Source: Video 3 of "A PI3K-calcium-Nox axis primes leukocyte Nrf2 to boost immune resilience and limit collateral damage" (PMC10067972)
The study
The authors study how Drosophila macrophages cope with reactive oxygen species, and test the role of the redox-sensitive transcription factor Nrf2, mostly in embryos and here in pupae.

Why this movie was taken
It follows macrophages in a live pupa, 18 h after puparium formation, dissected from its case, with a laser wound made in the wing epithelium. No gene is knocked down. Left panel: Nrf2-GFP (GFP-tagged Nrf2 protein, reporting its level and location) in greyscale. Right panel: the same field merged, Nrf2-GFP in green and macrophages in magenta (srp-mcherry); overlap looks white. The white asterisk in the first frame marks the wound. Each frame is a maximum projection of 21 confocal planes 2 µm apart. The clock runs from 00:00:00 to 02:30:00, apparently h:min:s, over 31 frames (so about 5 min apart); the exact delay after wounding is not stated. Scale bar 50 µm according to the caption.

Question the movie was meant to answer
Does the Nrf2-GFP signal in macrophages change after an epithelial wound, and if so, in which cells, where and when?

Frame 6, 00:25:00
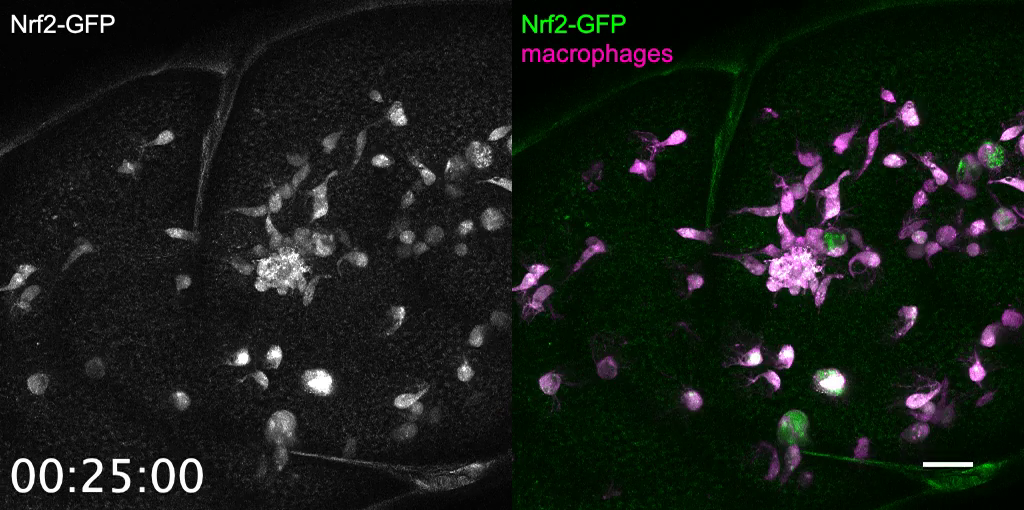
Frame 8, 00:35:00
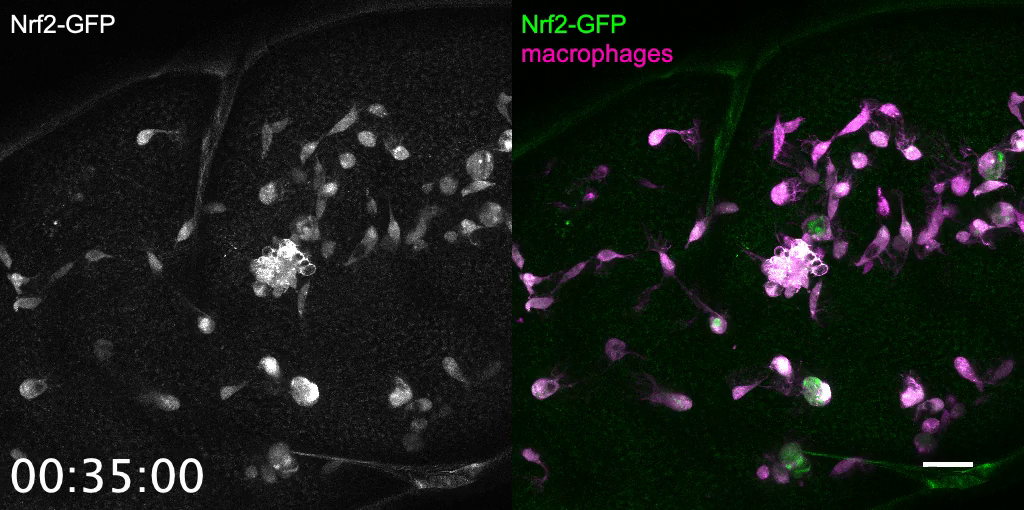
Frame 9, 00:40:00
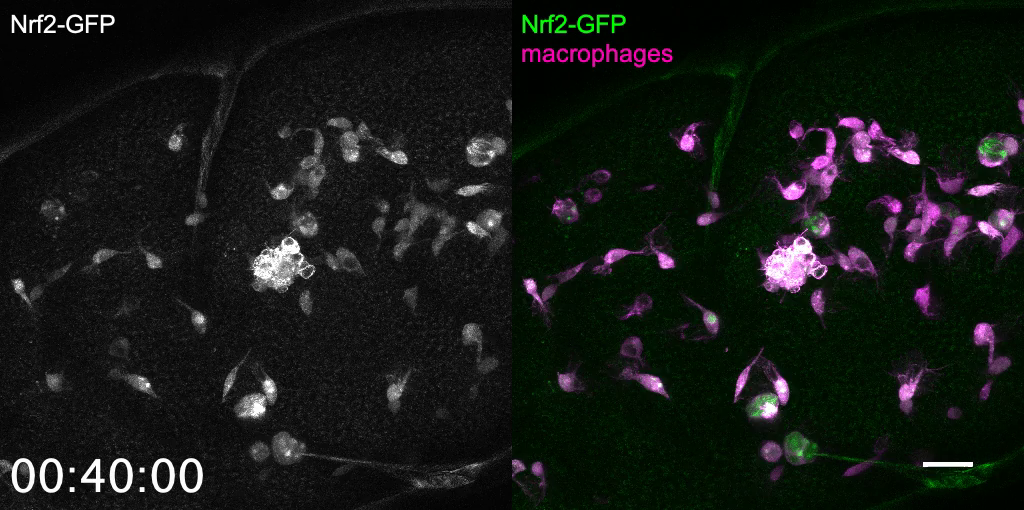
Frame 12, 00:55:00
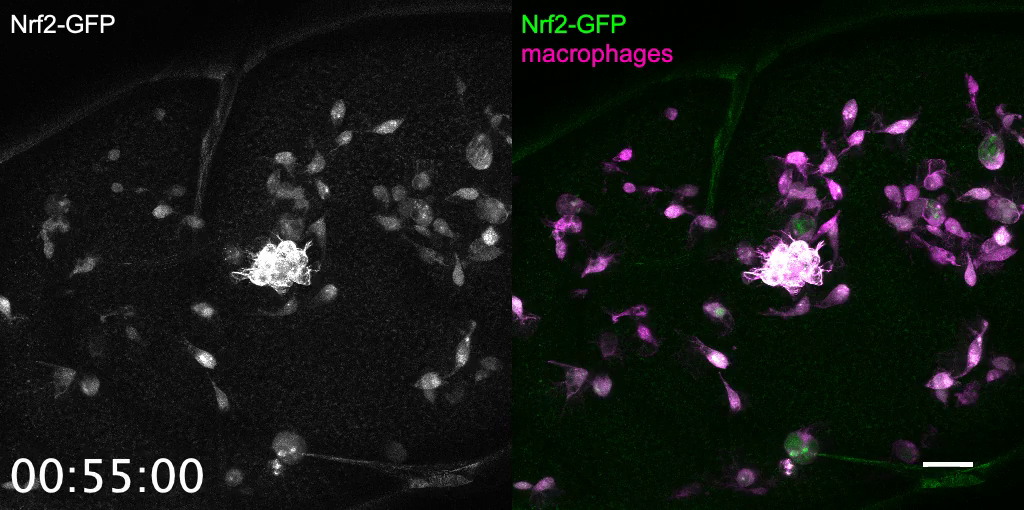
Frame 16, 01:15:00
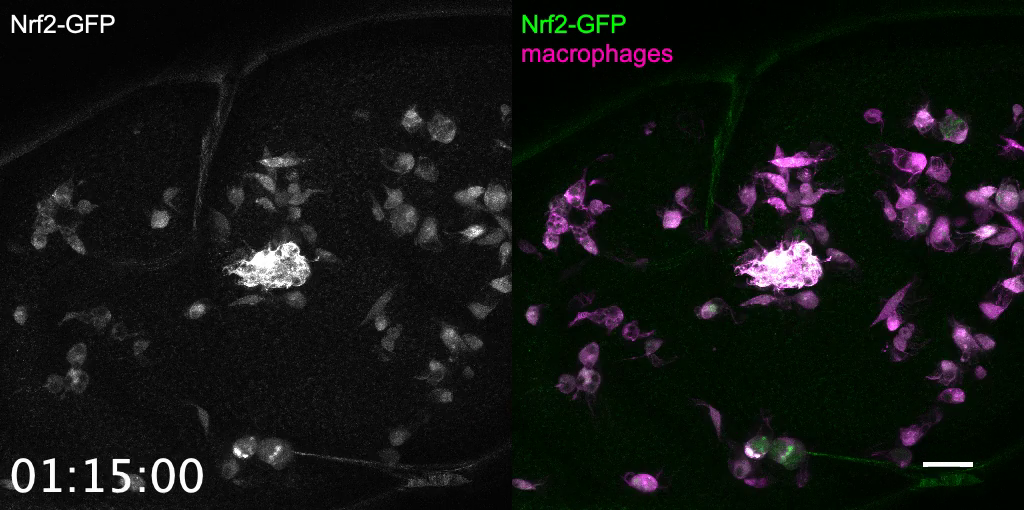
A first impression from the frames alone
Vacuole onset and the local Nrf2-GFP excess coincide, after the cells have already arrived. Frames: macrophages cover the wound by 5-10 min and are compact by 25 min. Thin-walled dark compartments and the first wound-specific Nrf2-GFP excess at equal mCherry then appear together at about 30-35 min. Vacuolation spreads later, while Nrf2-GFP is already on its plateau. Inference: engulfment or prolonged attachment, rather than arrival, may start Nrf2 accumulation; a shared upstream stress is also possible. Whether one process leads the other is unresolved at 5 min sampling.

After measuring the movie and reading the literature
Wound macrophages brighten as they fill with bubbles
In one fly pupa, macrophages packed on a wound show large dark bubbles from about half an hour into the movie, in the same period as a rise in a green stress-protein signal, but much of that rise is shared with the cells' red label, so the movie does not show that one causes the other.

The deciding test could not be met here: no per-cell trace of first compartment against GFP/mCherry was obtained, the only ring traced was unreadable, and engulfment is never blocked. What follows is one wound in one pupa.

Macrophages crowd the wound by frames 2-3 and are compact by frame 6. Thin-walled dark compartments are first visible at frame 7 (30 min) and obvious at frames 8-10, in both channels. A hole detector is positive in 1 of 7 frames before frame 8 and 23 of 24 after; 5 of 5 later frames dimmed to early contrast still give holes. This half stands. Later spread of vacuolation is not supported by the counts.

Nrf2-GFP does not switch on at 30-35 min. It climbs from frame 2, before compartments, while distant macrophages stay level. mCherry brightens and clips in the same cells, so much of the rise may be cells rounding up and stacking (inference). At equal mCherry, unclipped bright pixels are 0.93-1.08 in frames 1-7 and at least 1.08 in 24 of 24 later frames, stepping at frame 9. But only 5 of 12 frames exceed the spread of distant cells in the bright band, 1 of 13 in the dimmer band, and none in frames 8-11. More than half the cluster cannot be normalised. A small excess is likely; its onset and order relative to compartments are unresolved.

Distant vacuolated macrophages give a mixed answer: 16 cell-observations, higher early (5, p=0.012), not later (p=0.70, 0.19). In the control embryo of V2, macrophages already carry vacuoles at the start, and holes per area do not rise, so it does not repeat the onset; its plain GFP label rises only about 1.2-fold near the wound, which argues that packing alone may not explain a 2.3-fold Nrf2-GFP rise.

Fig. 4K shows this movie's cluster and K' plots Nrf2-GFP as significant from 10 min, highest at 40. The 10 min point counts against a purely post-engulfment start, unless it too reflects brightness. Fig. 1 establishes corpse uptake, ROS and Nrf2 in embryos, and the text invokes debris uptake at wounds. Timing of compartments against Nrf2 was not found there. The '40 min' panel matches clock 50 min, so absolute times are uncertain.

Verdict: a familiar phagocytic response loosely coinciding with an already reported Nrf2 rise. The causal reading extends the authors' own model and is untested.

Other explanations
1. Engulfment starts Nrf2 accumulation at the wound (first reader). For: in embryos ROS increases with phagosome number and H99 macrophages have lower ARE-GFP (Fig. 1); compartments by frame 7, matched step at frame 9. Against: raw GFP climbs from frame 2; Fig. 4K' already significant at 10 min; distant vacuolated macrophages show no consistent excess: 16 versus 524 cell-observations (same cells may recur across frames), medians 1.07 vs 0.95, pooled p=0.044, but by period 1.29 vs 0.92 (5 observations, p=0.012), 0.82 vs 0.95 (5, p=0.70), 1.13 vs 0.97 (6, p=0.19). Too few to refute; the early set points for this rival. No engulfment block exists. About 15%.

2. Optical only: cells stack or move nearer the surface, green gaining more than red, plus clipping and display scaling. For: both channels rise; maximum projection without depth; excess mostly within the null. Against: one sign in 24 of 24 frames; normalised sharpness flat from frame 2, so no sudden refocus. About 20%.

3. A shared cue (wound peroxide) raises Nrf2 independently of uptake. For: early K' point; the paper cites Duox ROS at wounds. Against: no ROS sensor here. Compatible with the best explanation, so given no separate share.

4. Compartments are blebs or swollen dying cells. For: rim position, some about 15 px (about 15 um by the scale bar). Against: one ring followed by eye through frames 7-14 (35 min). No corpse or membrane marker. About 10%.

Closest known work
Nearest: PMC10067972 (opened; source). Same: this pupa, wound-induced Nrf2-GFP with a time course, and the uptake-ROS-Nrf2 link in embryos. Left as new: only the approximate timing of visible compartments relative to the GFP rise, in 1 pupa.
PMC4912690 (opened): corpses fill embryonic macrophages as vacuoles; H99 macrophages at wounds still engulf necrotic debris. Differs: no Nrf2 in passages read.
PMC6101747 (opened): pupal hemocytes engulf debris at laser wounds. Differs: no Nrf2 in passages read.
PMC6113741 (opened): hemocytes and fat body cells clear pupal wound debris. Differs: no Nrf2 in passages read.
PMC6868510 (opened): injury-induced cytoprotection including Nrf2 in epithelium. Differs: not macrophage compartments.
PMC8001822 (abstract only): macrophages engulfing apoptotic or eryptotic cells induce HO-1; mammalian.

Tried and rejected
- First ring-sector detector: noise region contained cells; no usable trend.
- Sharpness: wound mCherry 0.26-0.32 from frame 2, flat; no sudden refocus.
- Matched excess over all unclipped wound pixels: no clear step; dim edges dominate.
- mCherry hole counts in the cluster: no onset (2-5 in frames 1-7, 0-7 later), useless because of clipping.
- Single ring, excess 1.23, 1.12, 1.02, too few pixels, 1.41 in frames 7-11 on 26-103 pixels: unreadable.
- Ring side versus left side: sparse and inconsistent.
- Bleaching or haze: GFP background falls 23 to 9 while wound GFP climbs, so neither makes the rise.
- V2 as a repeat of vacuole onset: withdrawn, holes per area do not rise.
- Figure-to-frame match was by eye.
- Not run: per-cell or per-sector comparison of compartmented and uncompartmented wound cells.

